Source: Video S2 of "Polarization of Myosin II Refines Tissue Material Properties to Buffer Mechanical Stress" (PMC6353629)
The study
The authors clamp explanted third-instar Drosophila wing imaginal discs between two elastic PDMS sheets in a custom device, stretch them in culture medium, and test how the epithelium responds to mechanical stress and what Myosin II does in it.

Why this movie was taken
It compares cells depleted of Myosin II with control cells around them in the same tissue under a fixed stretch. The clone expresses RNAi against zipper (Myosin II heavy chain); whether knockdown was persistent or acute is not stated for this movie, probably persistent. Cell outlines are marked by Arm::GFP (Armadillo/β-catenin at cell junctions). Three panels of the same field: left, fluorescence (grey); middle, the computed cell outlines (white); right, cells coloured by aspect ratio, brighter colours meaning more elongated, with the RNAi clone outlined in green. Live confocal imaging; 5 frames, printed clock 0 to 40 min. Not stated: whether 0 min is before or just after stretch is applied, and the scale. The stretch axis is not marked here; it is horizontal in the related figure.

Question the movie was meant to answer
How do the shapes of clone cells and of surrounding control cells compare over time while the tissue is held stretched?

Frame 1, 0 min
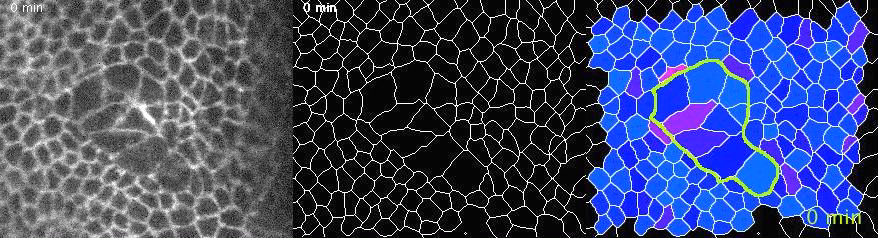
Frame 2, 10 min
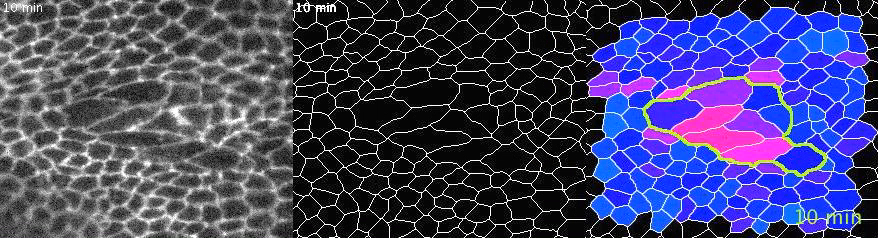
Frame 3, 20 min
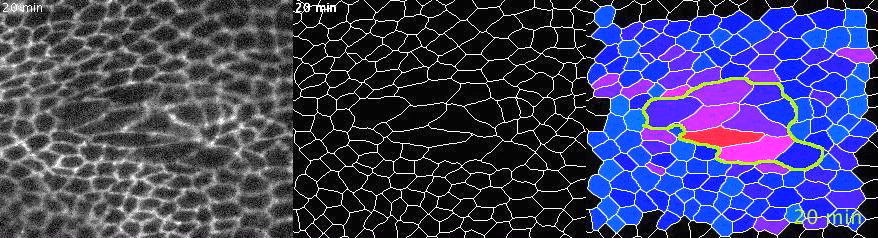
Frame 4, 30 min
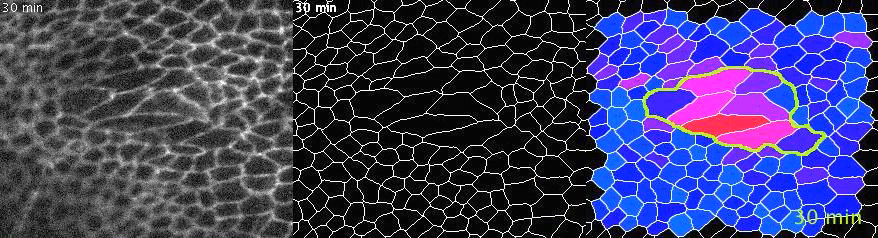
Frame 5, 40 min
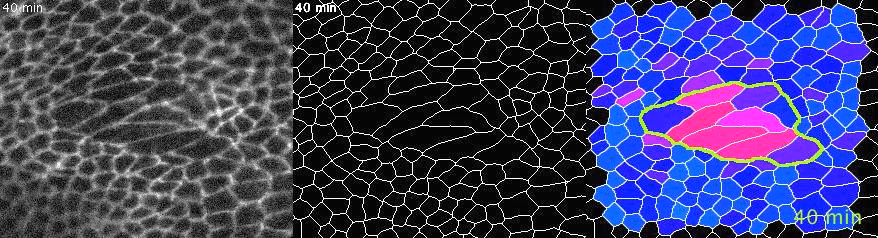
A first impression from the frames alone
A myosin-depleted patch takes the same strain as its surroundings. Seen: the tissue lengthens about 39% and narrows about 22% between 0 and 10 min, and the clone outline deforms by the same amount, although its individual cells become far more elongated. Established: a markedly softer inclusion in an elastic sheet stretched from its ends should strain more than the sheet. Inference: large-scale strain may be set by something other than apical myosin, such as basal matrix, lateral cortex or the PDMS sheets, with myosin governing only how apical cell shapes divide up the strain. Nine cells and one step could hide a moderate stiffness difference.

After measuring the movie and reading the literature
One myosin-poor patch: equal strain not established
In one stretched fly wing disc, a nine-cell myosin-depleted patch first deformed within the upper part of the range of normal tissue and later moved beyond it, so one small patch cannot show that myosin leaves tissue-scale stretch unchanged.

What cannot be tested comes first: this is one clone of nine cells in one disc, with no basal view, matrix perturbation or second clone movie. Neither of the two other movies opened contains a zipper clone. The cause of any strain match is therefore untested.

The match is partly there. I followed 131 cells through the stretch, with 94% of neighbour relations kept. By cell centres, the clone lengthened 1.39-fold and narrowed to 0.78; the surroundings 1.34 and 0.79. Nine centres leave a wide margin, 1.27-1.50 for length. Following 29 contacts on the clone's perimeter is tighter and agrees better with its measured area. It gives 1.40 by 0.73, about 25% more shape strain than the mean of 55 equal-area control patches measured identically. Yet 4 of those 55 reach the clone value, and the patches overlap, with only about three disjoint. At 10 min neither equality nor excess is established.

Equality does not persist in this clone. Control patches reaching its cumulative strain number 2 of 56 at 20 min and none of 56 at 30 and 40 min. Control tissue shortens while the clone does not, most on its left side, consistent with the authors' spring-and-dashpot picture and Fig S1G. Between 10 and 20 min alone no divergence is seen, and narrowing during the hold is not distinctive.

The apparent contradiction with very elongated cells is partly geometry. With few neighbour exchanges, patch strain and mean cell strain should agree (PMC4811803), and in the clone they do on average: 0.313 observed, 0.321 expected. Giving clone cells only the outside deformation would already raise their mean aspect ratio to 2.23, against 1.75 for controls; observed are 2.55 and 1.65. Starting shape thus explains about half the gap. Against a simple affine account, the clone median is 2.51 rather than the predicted 1.93.

Published stills divide. Read by eye, Fig S1F shows a clone straining more than its ring, whereas S1H and S1I' show similar strain in clone and control strips. Much of those strips lies alongside the clone, where continuity favours equal lengthening.

A simple inclusion formula, only a guide at these strains, gives stiffness about 0.6 of the sheet, but about 0.3-1.2 once control variation is allowed (inference). The expected soft-patch effect is no larger than the error, meeting the first reader's own refutation criterion. Basal matrix remains a possibility (PMC7480841), not a finding.

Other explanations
1. Immediate strain truly equal and set by shared structures such as basal matrix (about 20%). For: length fit and outline prediction at 10 min; Fig S1H and S1I' look equal; matrix can maintain disc shape without contractility (PMC7480841). Against: higher mean strain, later divergence, Fig S1F. Cause untested.
2. Clone sits in a naturally high-strain region, with no stiffness effect needed at 10 min (about 20%). For: the highest control patches form a band above it; a cubic fit to outside cells predicts x1.42 by x0.77. Against: lower-order fits predict x1.36-1.37, and it does not explain separation at 30-40 min.
3. PDMS imposes strain directly (<3%): imaged tissue is suspended over a channel.
4. Tracking or membership error (<5%): 94% neighbour preservation, and 9 of 9 tracked clone cells remain inside the outline in frames 3-5.

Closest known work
PMC6353629 (source, opened): same experiment; reports cell aspect ratio, divergence under hold and contraction of in-series controls. Left over here: only a patch-level strain measurement in one clone, inconclusive at 10 min.
PMC4811803 (opened): without divisions, rearrangements or deaths, tissue deformation equals cell size/shape change; general, no stretched myosin clones.
PMC7480841 (opened): matrix maintains wing-disc shape after contractility is inhibited; concerns bending, not external stretch.
PMC5540905 and PMC3808387: search listings only, not opened.

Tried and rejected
Final aspect ratio alone as strain measure: confounded by starting shape. Clone/flank strain ratio 1.17, CI 0.92-1.49: too wide. Polynomial field prediction inside clone: degree-dependent. Neighbour exchange: 4 contacts lost and 3 gained of 47 in and around the clone, so present but few. Tracking Fig 1G landmarks: not confidently matched. My first version compared a perimeter value with a centre-fit value (22%); the like-for-like figure is 25%, with control spread included. It also said the later divergence was narrowing; the test shows length.

